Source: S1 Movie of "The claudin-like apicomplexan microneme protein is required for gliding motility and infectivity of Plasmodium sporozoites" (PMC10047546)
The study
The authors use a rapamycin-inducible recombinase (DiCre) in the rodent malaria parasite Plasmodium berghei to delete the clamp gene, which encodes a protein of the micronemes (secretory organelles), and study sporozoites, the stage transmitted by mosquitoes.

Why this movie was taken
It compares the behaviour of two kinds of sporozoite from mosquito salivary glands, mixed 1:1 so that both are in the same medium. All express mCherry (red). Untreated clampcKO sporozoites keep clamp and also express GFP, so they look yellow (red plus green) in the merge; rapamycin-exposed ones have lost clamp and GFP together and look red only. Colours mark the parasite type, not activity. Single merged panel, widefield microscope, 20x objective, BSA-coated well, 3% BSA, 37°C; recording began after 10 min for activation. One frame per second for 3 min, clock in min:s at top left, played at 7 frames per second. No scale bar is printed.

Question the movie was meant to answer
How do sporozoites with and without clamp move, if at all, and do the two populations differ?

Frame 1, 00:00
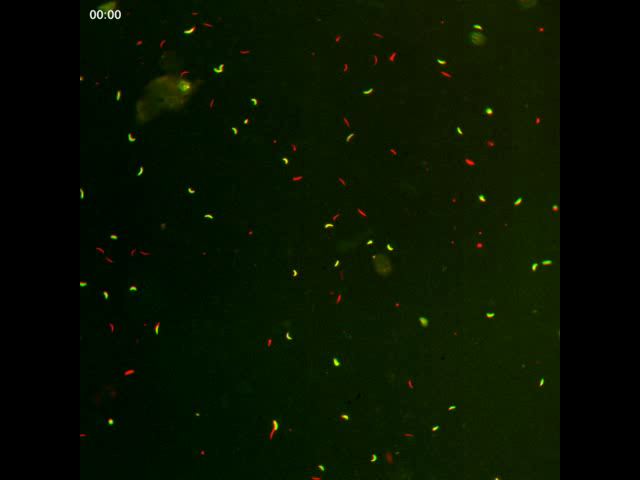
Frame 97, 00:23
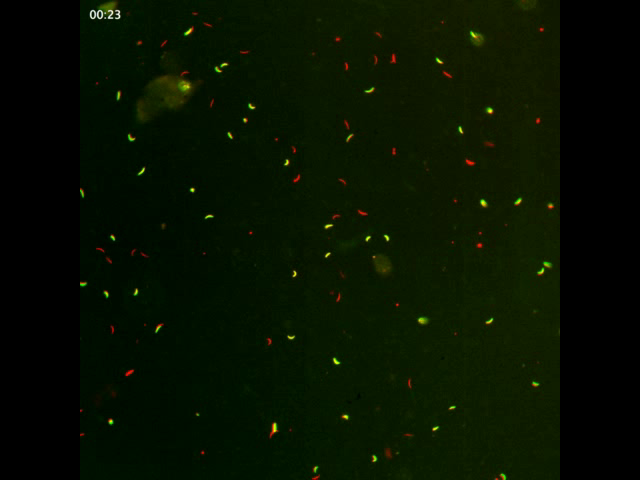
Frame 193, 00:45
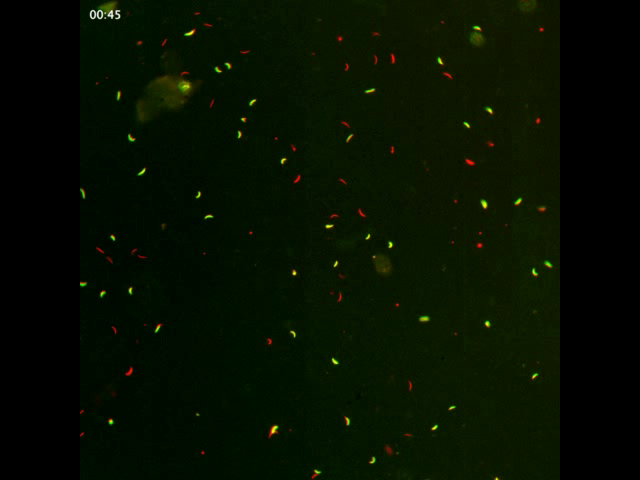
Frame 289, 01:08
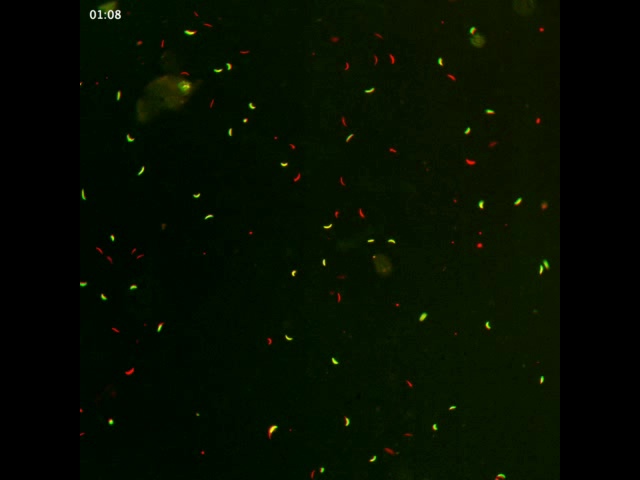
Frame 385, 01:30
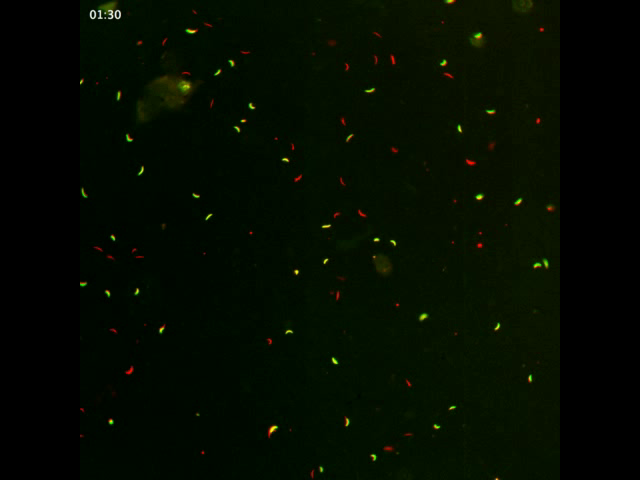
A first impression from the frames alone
Single sporozoites reverse their circling direction across a pause. Seen: the debris-side cell goes counterclockwise, pauses, clockwise (about 00:52-01:31), stalls compact, then counterclockwise again from about 02:45. The lower-right cell goes clockwise, stalls end-on, then counterclockwise from about 01:10. Known: counterclockwise turning is the usual bias. Inference: the cell may re-attach by its opposite face; alternatively it could move with the opposite end leading. These make different predictions about the polarity of the motor, and the movie cannot separate them because apical and posterior ends are not marked.

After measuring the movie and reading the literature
Four gliding sporozoites roll and reverse their circling
In one movie, 4 of 19 gliding malaria sporozoites changed from counterclockwise to clockwise motion with the same end in front and the bend on the other side, as if they had rolled over.

First, what is missing. The paper has no second movie, the apical end is unmarked and depth was not recorded. The roll is therefore inferred from outline, and repetition can be counted only inside this movie.

Sporozoites are bent cells that circle mainly counterclockwise on flat supports. The first reader reported two clamp-carrying cells that reversed across a pause. Tracking confirms both, at the times given. Neighbours never come close enough to swap.

The reader held that the movie cannot tell a turned-over cell from one led by its other end. For some changes it can. In 4 of 19 gliding cells a counterclockwise-to-clockwise change happens while the body stays elongated, so one end can be followed. In 4 of 4 the same end leads before and after, and the bend moves to the other side through a near-straight outline. Ten steady gliders show 3 wrong-sided frames of 1,654. Rolling predicts this; a motor reversal predicts another leading end and an unchanged bend. Two of the four, including a second reversal of the lower-right cell at 157 s that the reader missed, occur while the cell moves. The four differ in quality: the debris-side cell has a 64-degree step, one cell is nearly still for over 20 s, and one turns only about 48 degrees afterwards.

Against a general rule, the two clockwise-to-counterclockwise changes pass through upright stalls. There naive tracking gives the opposite end with an unchanged bend in 2 of 2. Labels also swap across upright phases in two cells that did not change sense, so I treat these as unreadable, not as rolls.

Clockwise motion is rare, 1,585 of 31,746 degrees. Five of six clockwise bouts, in four cells, were followed within 6 s by an upright shape, against 0 of 32 counterclockwise bouts. Because many counterclockwise bouts are fragments of one glide, 0 of 9 is the fairer figure. I noticed this afterwards, and one of the five is a defocused, nearly unbent cell. That one face holds less well is a guess to test.

The source paper does not report turning sense; Fig 4C projects it away. The nearest paper opened describes a flip onto one side during attachment; clockwise motion is also known. What is left as new is a roll that mirrors the circle with the leading end followed, provided Kudryashev 2012, which could not be opened, does not hold it. No clamp-deleted cell passed the gliding criterion, so this says nothing about CLAMP.

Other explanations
Opposite end leads without rolling (motor reversal or pendulum motion): about 5% for the 4 continuous changes, as it predicts another leading end and unchanged curvature; 0 of 4 show that. Open for the two CW-to-CCW changes through an upright stall (33 at 26-70 s, 26 at 95-163 s): in 2 of 2 naive tracking gives the opposite end with the same curvature, which goes against a roll. But end labels also swapped across upright phases in 25 and 20, which kept turning CW, as a labelling error would do. About 30% for these two stalls; re-attachment in a new orientation is simpler.
Identity swap: under 1%.
Passive drift or waving: under 5% for the 4 changes, as cells move along their own axis. More likely for the last CW bout of 20, which is defocused and almost unbent.
Splice or mirrored frames: under 1%; the clock runs in order and other cells keep their sense.

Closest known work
Nearest opened: PMC5438254 LIMP (passages): the sporozoite flips onto one side during initial attachment. Same kind of movement; new here is the roll during or between glides, with turning sense and leading end followed.
PMC12884444 (passages): mainly counterclockwise circles, chirality and dorsoventral polarity; no single-cell reversal in those passages.
PMC12606807 review (passages): counterclockwise circles and pendulum motion. PMC3406075 and PMC8557484, passages: pendulum or patch gliding, where the cell returns along its path; here the bend changes side.
PMC4286792 (passages): earlier 2D work described clockwise or counterclockwise sporozoites, so clockwise motion itself is not new.
PMC4116596 (Kudryashev 2012, chirality and directional motility): could not be opened; it may already report such flips.

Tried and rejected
Frame-selection script failed once and the first detector printed nothing; both rewritten. End identity through upright stalls: endpoint geometry for 33 shows contraction toward its former leading end and later motion led by the other end, which would favour a polarity switch, but ends cannot be told apart near axis ratio 1, so it is left open. Bout-ending comparison: Fisher p = 1.2e-5 rejected as evidence, because bouts are nested in few cells and CCW glides were split; also 26 reached a half-upright hold (axis ratio about 1.4) 6 s after a CCW bout, just above the 1.3 cut. No recount with merged bouts or a per-cell permutation was run. Searches and other papers opened gave nothing closer.

